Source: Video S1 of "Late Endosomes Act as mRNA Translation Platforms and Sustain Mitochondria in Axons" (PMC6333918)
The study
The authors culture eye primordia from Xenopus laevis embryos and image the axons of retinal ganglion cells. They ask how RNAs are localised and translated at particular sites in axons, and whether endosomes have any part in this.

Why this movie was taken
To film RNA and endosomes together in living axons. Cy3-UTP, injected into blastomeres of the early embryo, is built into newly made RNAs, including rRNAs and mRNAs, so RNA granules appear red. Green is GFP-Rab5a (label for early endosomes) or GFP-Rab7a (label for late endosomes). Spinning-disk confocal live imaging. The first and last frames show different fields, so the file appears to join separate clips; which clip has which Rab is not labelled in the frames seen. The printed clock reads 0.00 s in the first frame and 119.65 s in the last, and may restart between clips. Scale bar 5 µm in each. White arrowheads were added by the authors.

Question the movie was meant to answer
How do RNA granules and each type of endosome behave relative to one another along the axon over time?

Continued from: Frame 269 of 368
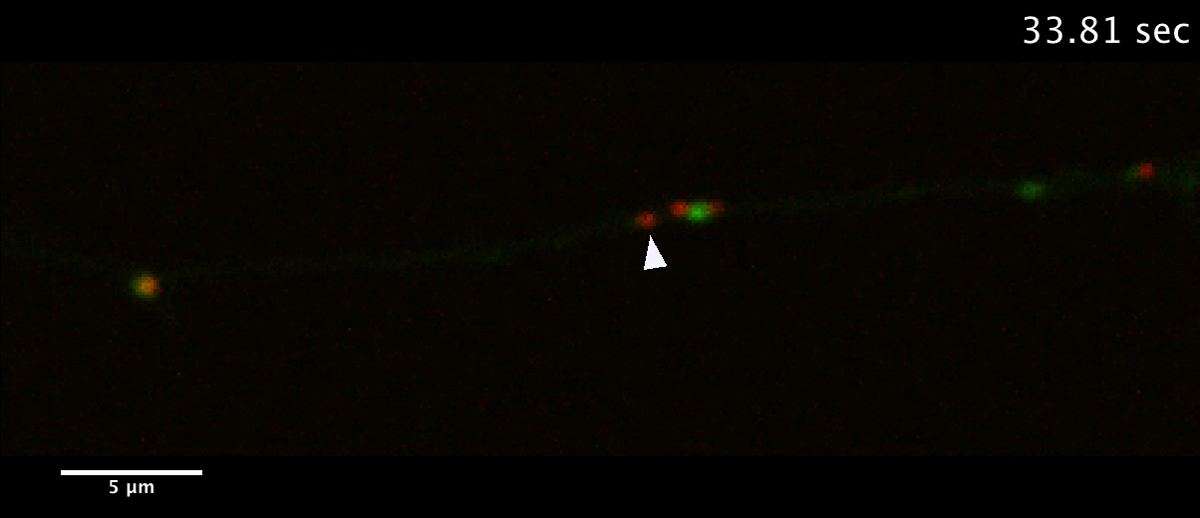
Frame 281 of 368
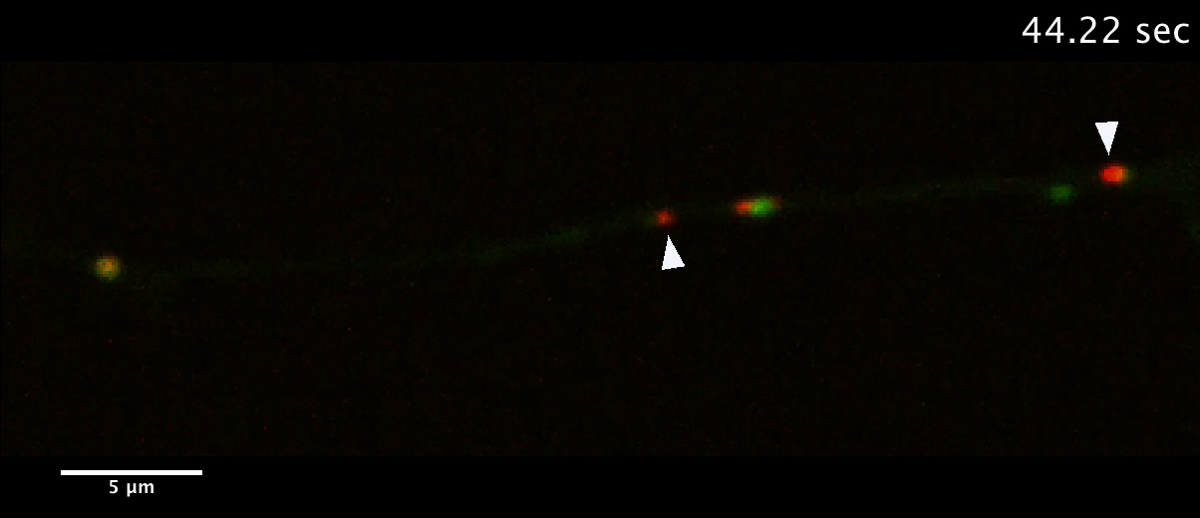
The late endosome leaves the arrowed granule behind, so the earlier halt looks more like a shared stopping place than capture. From about 37 s the endosome travels roughly 2 µm, at about 0.35 µm/s until 42 s, with its docked RNA still on the trailing flank. The arrowed granule shifts only about 0.6 µm, and its distance from the endosome's centre grows from about 1.8 to 3.3 µm. RNA at the membrane is therefore hauled, while a nearby granule is not. Faint RNA also emerges ahead of the endosome from about 36 s and runs off at about 0.9 µm/s, so unloading continues.

The isolated endosome reverses and runs nearly 2 µm the other way, fastest near 38 s, with RNA overlapping it throughout. This again favours tethering and argues against uniform drift.

At the far end, RNA bordered by faint Rab7a leaves the field. By 42 s a newly arrowed granule comes in with Rab7a on its trailing edge and moves at about 0.85 µm/s toward the RNA-poor endosome, stopping short of contact so far. Its RNA is over twice as bright and its Rab7a about twice as bright as in the complex that left, so it is probably a different complex or a merged one. Sequential exposures may exaggerate its offset.

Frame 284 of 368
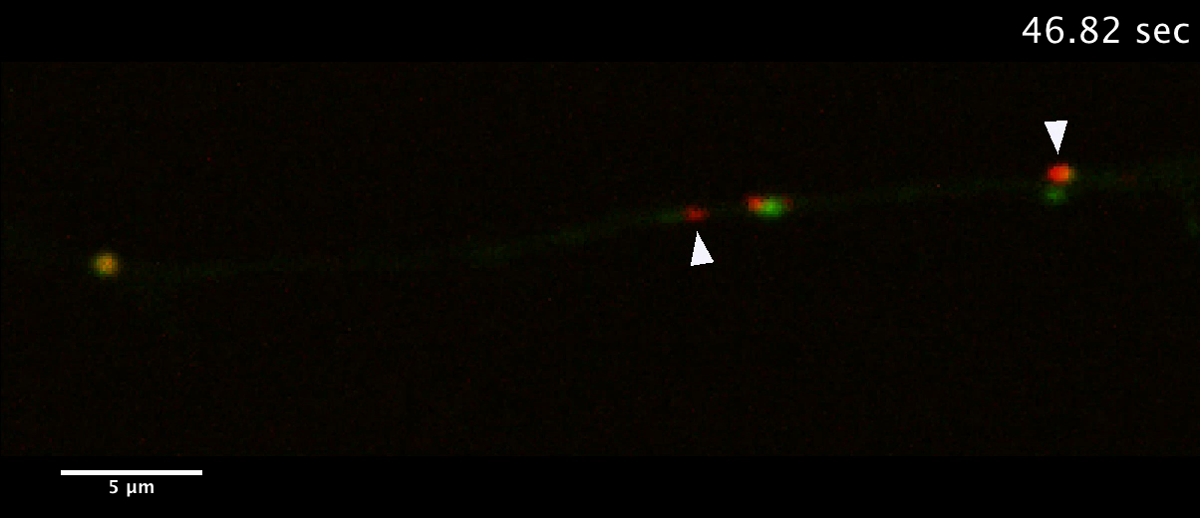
The granule left behind restarts and chases the late endosome. It stays parked until about 46 s, then covers about 1.1 µm in under 1 s, near 1.3 µm/s, with only faint Rab7a of its own. The endosome advances only about 0.4 µm, docked RNA still trailing and fainter RNA on its far flank, so their centre-to-centre gap shrinks from about 3.3 to 2.6 µm. An abrupt start after a long halt fits re-engagement of a motor better than passive dragging, though a loose, unseen link is not excluded.

At the far end, the other arrowed granule runs steadily at about 0.7 µm/s, Rab7a still on its trailing edge, and draws level with the nearly stationary RNA-poor endosome. They lie side by side across the axon, about 0.7 µm apart, so this could be the first contact or two cargoes passing on neighbouring tracks. What matters next is whether the granule stops or carries on. The isolated endosome rests with RNA overlapping it.

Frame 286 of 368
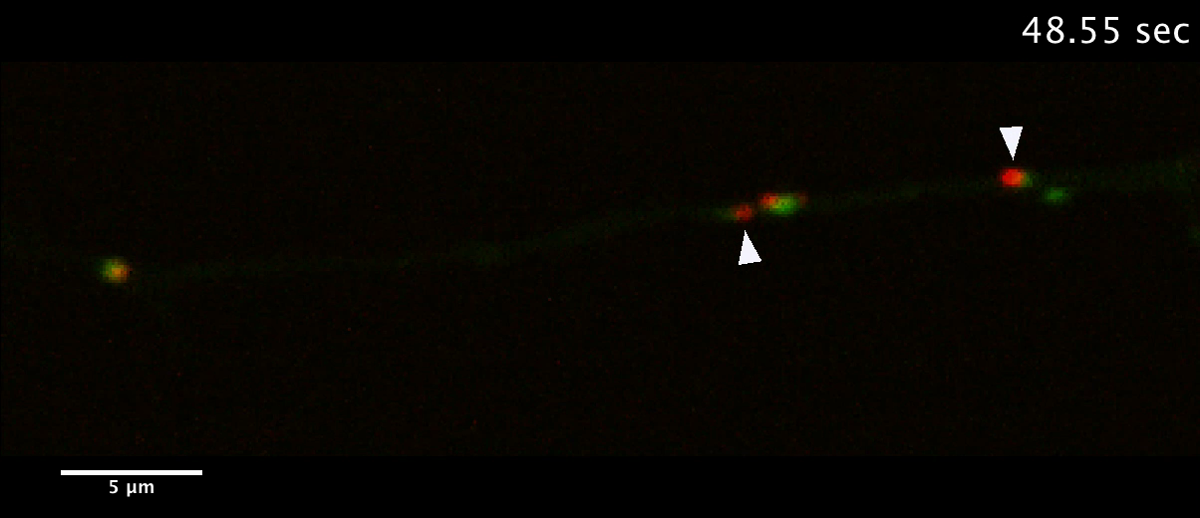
The granule at the far end passes the RNA-poor late endosome instead of docking, so last interval's meeting was two cargoes passing on neighbouring tracks. It runs through at about 0.85 to 1.1 µm/s and ends about 1.7 µm beyond an endosome that does not move, while keeping its own Rab7a signal on its trailing edge. It therefore probably already rides a small late endosome.

The chasing granule sustains about 1 µm/s in the opposite direction, while the late endosome creeps about 0.5 µm. Their gap shrinks from 2.6 to 1.4 µm, leaving the granule less than 1 µm from the docked RNA.

Both fast granules lead their Rab7a, by roughly 0.4 µm for the far one; at this speed a sub-second exposure delay, with RNA recorded after Rab7a, could produce that. Such a delay cannot explain RNA trailing the slow endosome, which supports real docking at its flank. The isolated endosome shifts about 0.4 µm with its RNA.

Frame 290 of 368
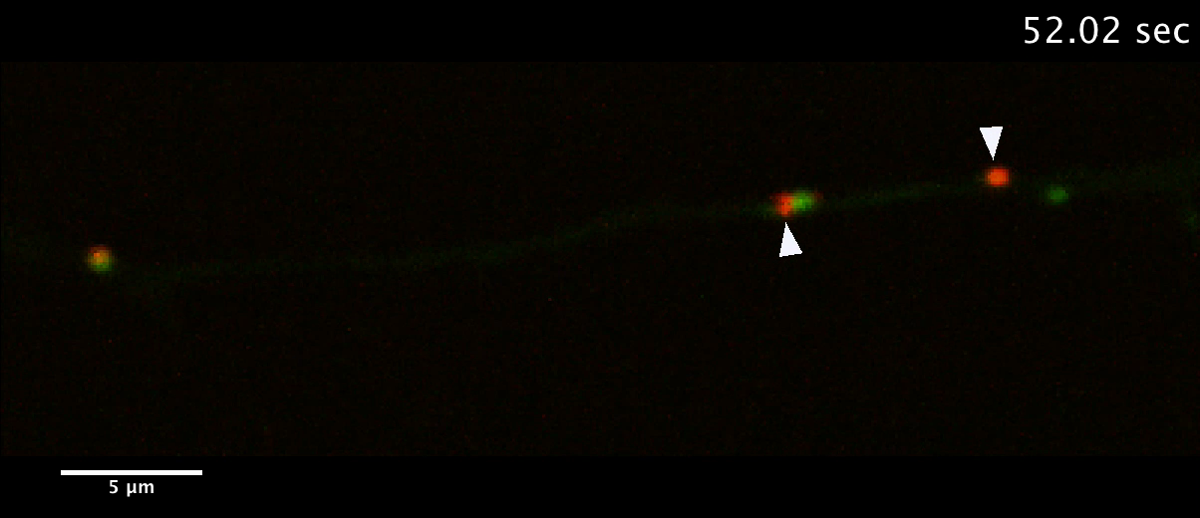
The chasing granule catches the late endosome, so RNA that was left behind can rejoin the organelle's trailing flank. It covers about 1.5 µm, unevenly, while the endosome advances about 0.6 µm in the same direction. By 51 s its RNA merges with the RNA already docked there, the two lying roughly side by side across the axon. It then barely advances through 52 s, about 0.6 µm from the endosome's centre and far closer than during its earlier halt. This could be the start of docking, but contact has lasted only about a second, so a pause before passing remains possible.

The far granule slows and parks from about 50 s, roughly 2 µm beyond the RNA-poor endosome. Its Rab7a now overlaps the RNA almost completely, which supports exposure delay as the source of the earlier offset and suggests that RNA and a small late endosome travel together.

The isolated endosome moves about 0.7 µm the opposite way from the central endosome, keeping its RNA, so axoplasmic drift cannot explain both.

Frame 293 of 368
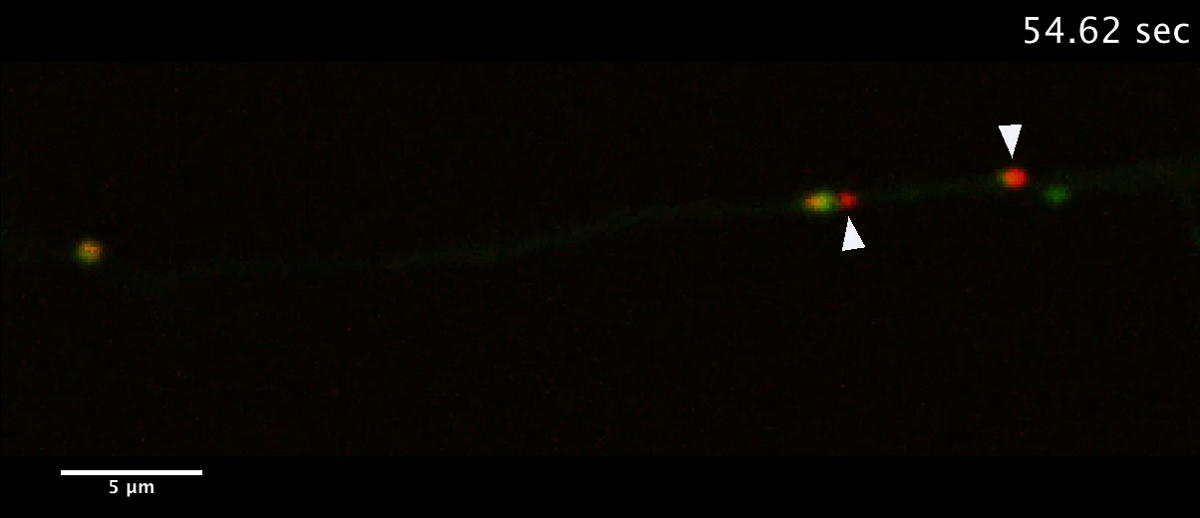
The chasing granule crosses the late endosome from its trailing to its leading side, so RNA can move past an organelle it has just touched. By 52.9 s it lies beside the endosome, while other RNA remains on the trailing flank. It then emerges ahead, travelling at about 0.9 µm/s or more with no distinct Rab7a, although faint signal could be lost in the endosome's. The RNA ahead is about three times brighter than the faint RNA that previously lay on that flank, so the granule itself has probably moved across; the faint RNA is no longer separable and may have merged with it.

The endosome barely moves until 53.8 s, then advances about 0.6 µm behind the granule, carrying its own RNA. The granule leads by about 0.9 µm, but up to half of that could be exposure delay at this speed. It may be leaving under its own motor or staying on a loose link; two seconds cannot decide.

The far granule reverses toward the RNA-poor endosome, covering about 0.6 µm, mostly late. Its Rab7a trails again, now on the opposite side, strengthening exposure delay as the explanation. The isolated endosome keeps its RNA as it moves about 0.4 µm the other way.

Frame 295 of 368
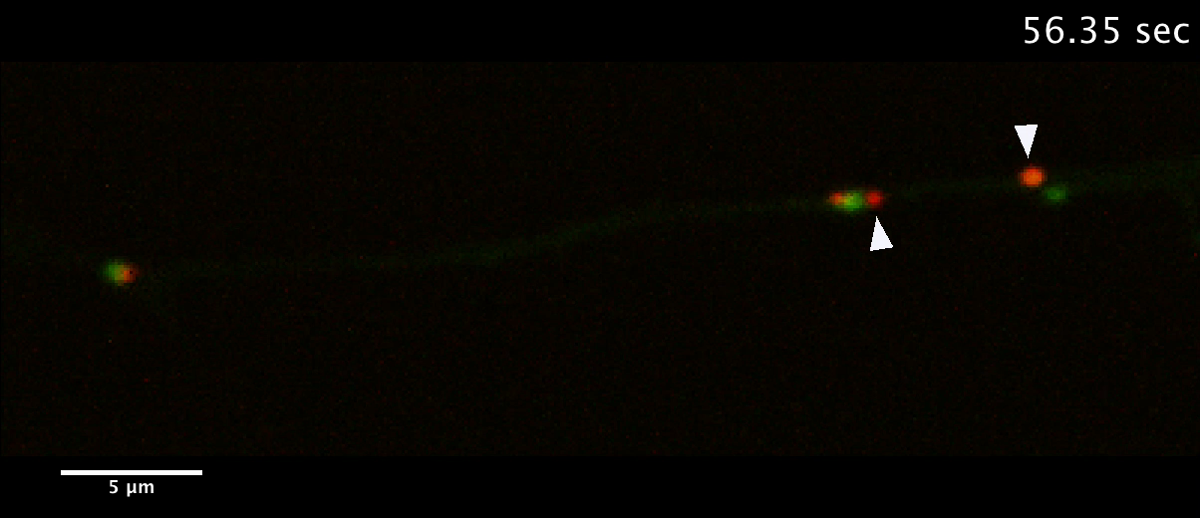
The late endosome and the granule ahead of it now travel as a unit, which favours a loose link over a granule simply drawing away. The endosome advances about 1.1 µm in 1.7 s and the granule about 1 µm. After the endosome gains slightly, their gap holds near 0.8 µm while both slow to about 0.5 µm/s. The resident RNA stays on the trailing flank. Matched slowing suggests a link, although two seconds of co-motion could also be independent cargoes on one track.

The far granule runs about 0.6 µm, then stops 1 µm short of the stationary RNA-poor endosome. Its Rab7a again coincides with RNA on stopping, as exposure delay predicts, so the central granule's true lead may be shorter than it appears.

The isolated endosome reverses and runs about 1.3 µm within a second, its RNA on the leading side, probably partly from that delay. This burst, while other cargo rests, argues against uniform drift.

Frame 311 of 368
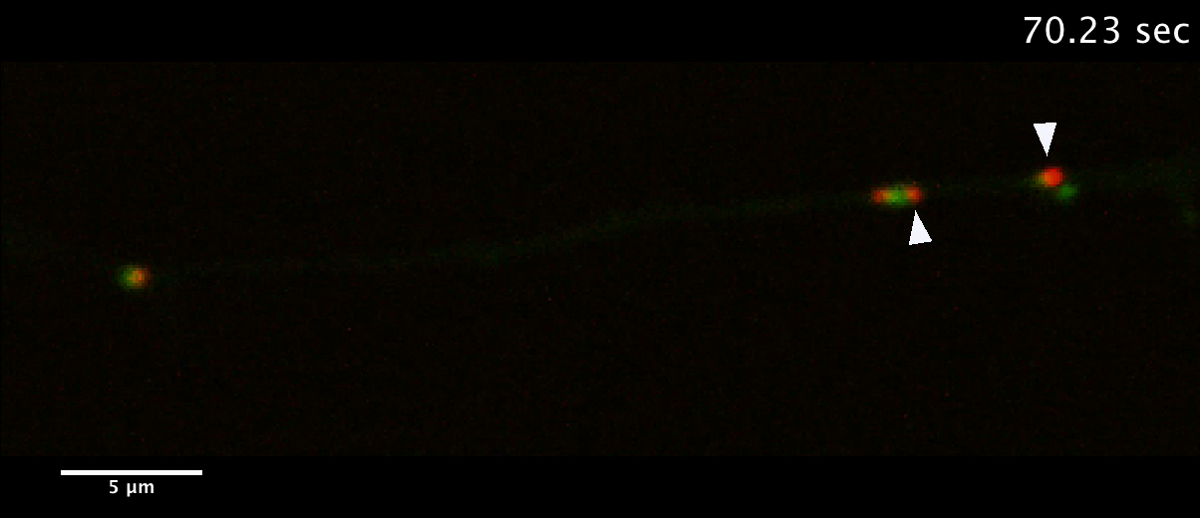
The late endosome now holds RNA on both flanks through a run, a rest and a restart, so the granule that crossed it probably docked on its leading side. All three advance about 1.2 µm by 60.7 s, stay parked until 67.6 s, then move another 0.4 µm or so together. The granule's lead shrinks from 0.8 to about 0.6 µm, as expected if exposure delay exaggerated it, but persists at rest, so the RNA probably sits on the endosome's leading edge. Fourteen seconds of shared stop-and-go favours tethering, although a shared obstacle could explain the pause alone.

The far granule stays nearly still with its overlapping Rab7a until 67.6 s, then returns about 0.9 µm to the RNA-poor endosome, ending 0.7 µm from its centre; whether it docks is unknown.

The isolated endosome shuttles by up to 1 µm, keeping its RNA. The RNA leads in either direction and overlaps otherwise, supporting exposure delay over any real separation there.

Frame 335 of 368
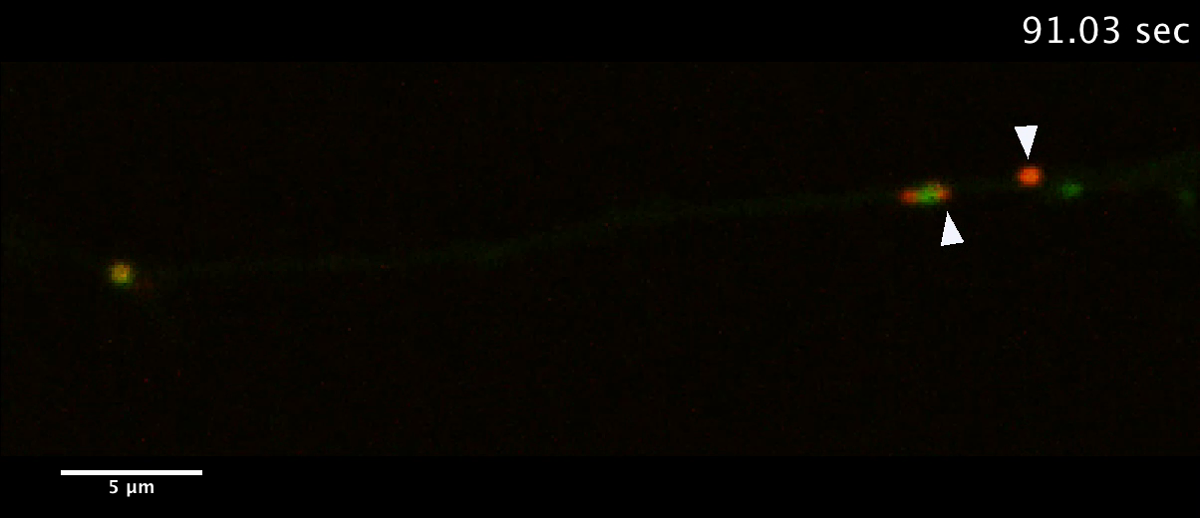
The late endosome keeps RNA on both flanks, but the two attachments differ. It barely moves until 80.6 s, then advances about 0.7 µm by 84.1 s with the leading RNA at its edge, while the trailing RNA moves only 0.2 µm. The gap behind widens from about 0.6 to 1.1 µm and persists at 87.6 s, although the endosome has almost stopped. Exposure delay cannot easily explain that. By 91 s the trailing RNA has caught up, as a slack or stretchy link would allow, although brief detachment and independent motor transport are also possible.

The far granule lingers beside the RNA-poor endosome for nearly 20 s, with both making small, poorly matched shifts. They then part: the granule moves about 1.1 µm toward the central endosome, while its neighbour goes slightly the other way. Prolonged proximity alone therefore did not mean docking.

The isolated endosome sits where a thin side process leaves the axon. A faint granule with no clear Rab7a runs up to it between about 86 and 88 s, at roughly 1.2 µm/s, and RNA of similar brightness then shows beyond it, at the mouth of the side process. It has therefore probably paused there. The endosome shuttles within about 0.8 µm and keeps its own RNA; a brief offset at 80.6 s fits exposure delay.

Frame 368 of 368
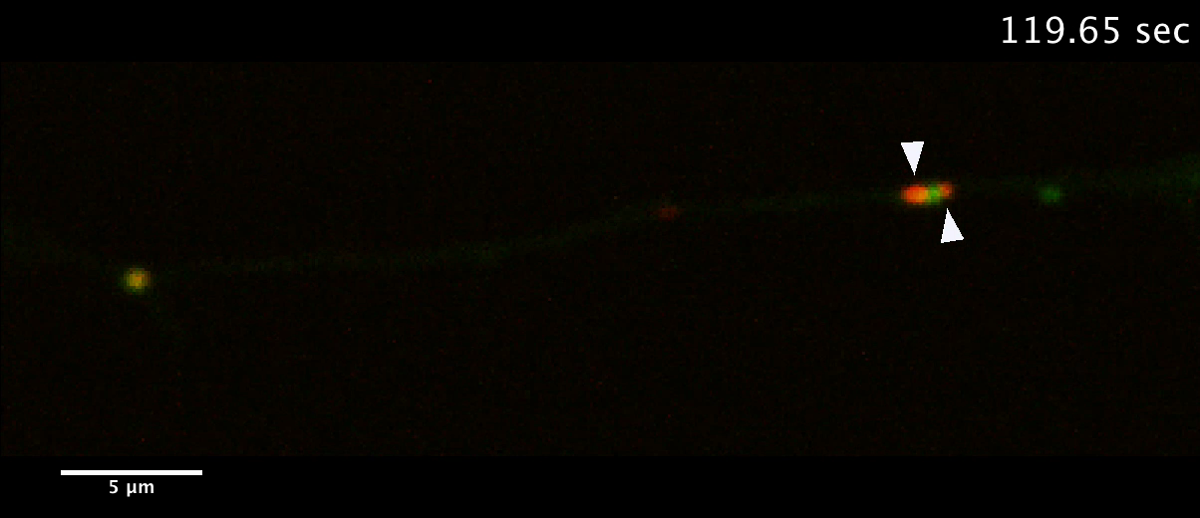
The late endosome gains a granule that first passes it by, so an overshoot does not rule out later docking. The far granule leaves its RNA-poor neighbour and covers about 4.4 µm by 96 s, near 0.85 µm/s, crossing the central endosome to its trailing flank. By 101 s it lies about 1.4 µm beyond the RNA there, then reverses and returns by 105 s. It stays until the end, about 15 s, while the endosome hardly moves and keeps RNA on its other flank. Reversal and prolonged contact suggest capture, perhaps between two Rab7a membranes, but no shared run tests it.

The isolated endosome shuttles about 1 µm and keeps its own RNA. A 0.7 µm offset as it jumps at 96 s closes within a second and flips as it returns, so exposure delay explains it. The faint granule beside it stays near the side process, moves nearly 2 µm into that process around 101–104 s, comes back, and after 110 s departs along the main axon at about 1.7 µm/s without visible Rab7a. It thus lingered about 20 s without joining the endosome's moves. In retinal axons in vivo, RNA granules often dock at sites of branch emergence [PMC5563073], so the side process, rather than the endosome, may have held it.

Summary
In these retinal ganglion cell axons, RNA granules and Rab-labelled endosomes are separately motile cargoes that can couple reversibly. In the GFP-Rab5a axon, RNA sits at the edge of early endosomes from 0 s. Granules join an endosome (about 24 s), leave it (about 40 s) or pass a neighbour (58–64 s). The arrowed pair reverses together near 80 s, then runs about 5 µm from 117 to 136 s with RNA trailing.

In the GFP-Rab7a axon, a late endosome hauls RNA about 4 µm by 10 s, releases a granule near 15 s that speeds off at about 2 µm/s, and leaves a parked granule behind at 37–42 s. That granule catches up by 51 s, crosses to the leading flank and shares the endosome's run, rest and restart until about 70 s. A second granule overshoots, returns by 105 s and stays to the end. Probably microtubule motors drive these stop-and-go runs; tethers would let endosome motors move RNA too.

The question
The movie answers this partly. RNA granules associate with both endosome types, often at the flank, and some pairs pause, run and reverse together, which favours tethering over crowding. The best evidence is frames 132 and 166 for early endosomes, and 269, 281 and 311 for late ones. Association is selective and dynamic: granules also pass, separate or travel without clear Rab signal (104, 112, 269, 368). One axon per Rab cannot show which endosome type carries more RNA. In the Rab7a axon RNA appears to be recorded roughly half a second after the endosome, which creates false gaps during fast movement; offsets that persist at rest are more trustworthy. Limited resolution blurs contact, occasional identity swaps cannot be excluded, and nothing here reports translation.

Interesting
1. RNA changes flanks, and its gap from the endosome opens and closes (frames 150, 335). A flexible tether, or one sliding over the membrane, could do this. In other work annexin A11 tethers RNA granules to lysosomes [PMC6890474], and FERRY is proposed to link mRNA to Rab5 endosomes [PMC11928052]; neither is tested here. Moderately sure of the variable gap, less of a tether. Test: simultaneous two-colour, super-resolution tracking, with these linkers depleted.

2. Some granules without clear Rab partners outrun endosomes, at up to about 1 µm/s in the Rab5a axon and about 2 µm/s in the Rab7a axon (frames 150, 269, 368). The fastest in the Rab7a axon all go the same way, and one of them started on a late endosome. They may recruit motors directly or ride unlabelled carriers. Fairly sure of the motion, unsure of the carrier. Test: co-image Rab5a, Rab7a, lysosomes and mitochondria, with the cell body's direction known, then inhibit kinesin or dynein.

3. One Rab7a endosome stays RNA-poor although fast granules pass it and one lingers beside it for nearly 20 s; that granule later settles at an RNA-bearing endosome (frames 269, 335, 368). Late endosomes may differ in docking factors. Low confidence: one example. Test: measure contact times across many endosomes, with labelled adaptors and defined mRNAs.

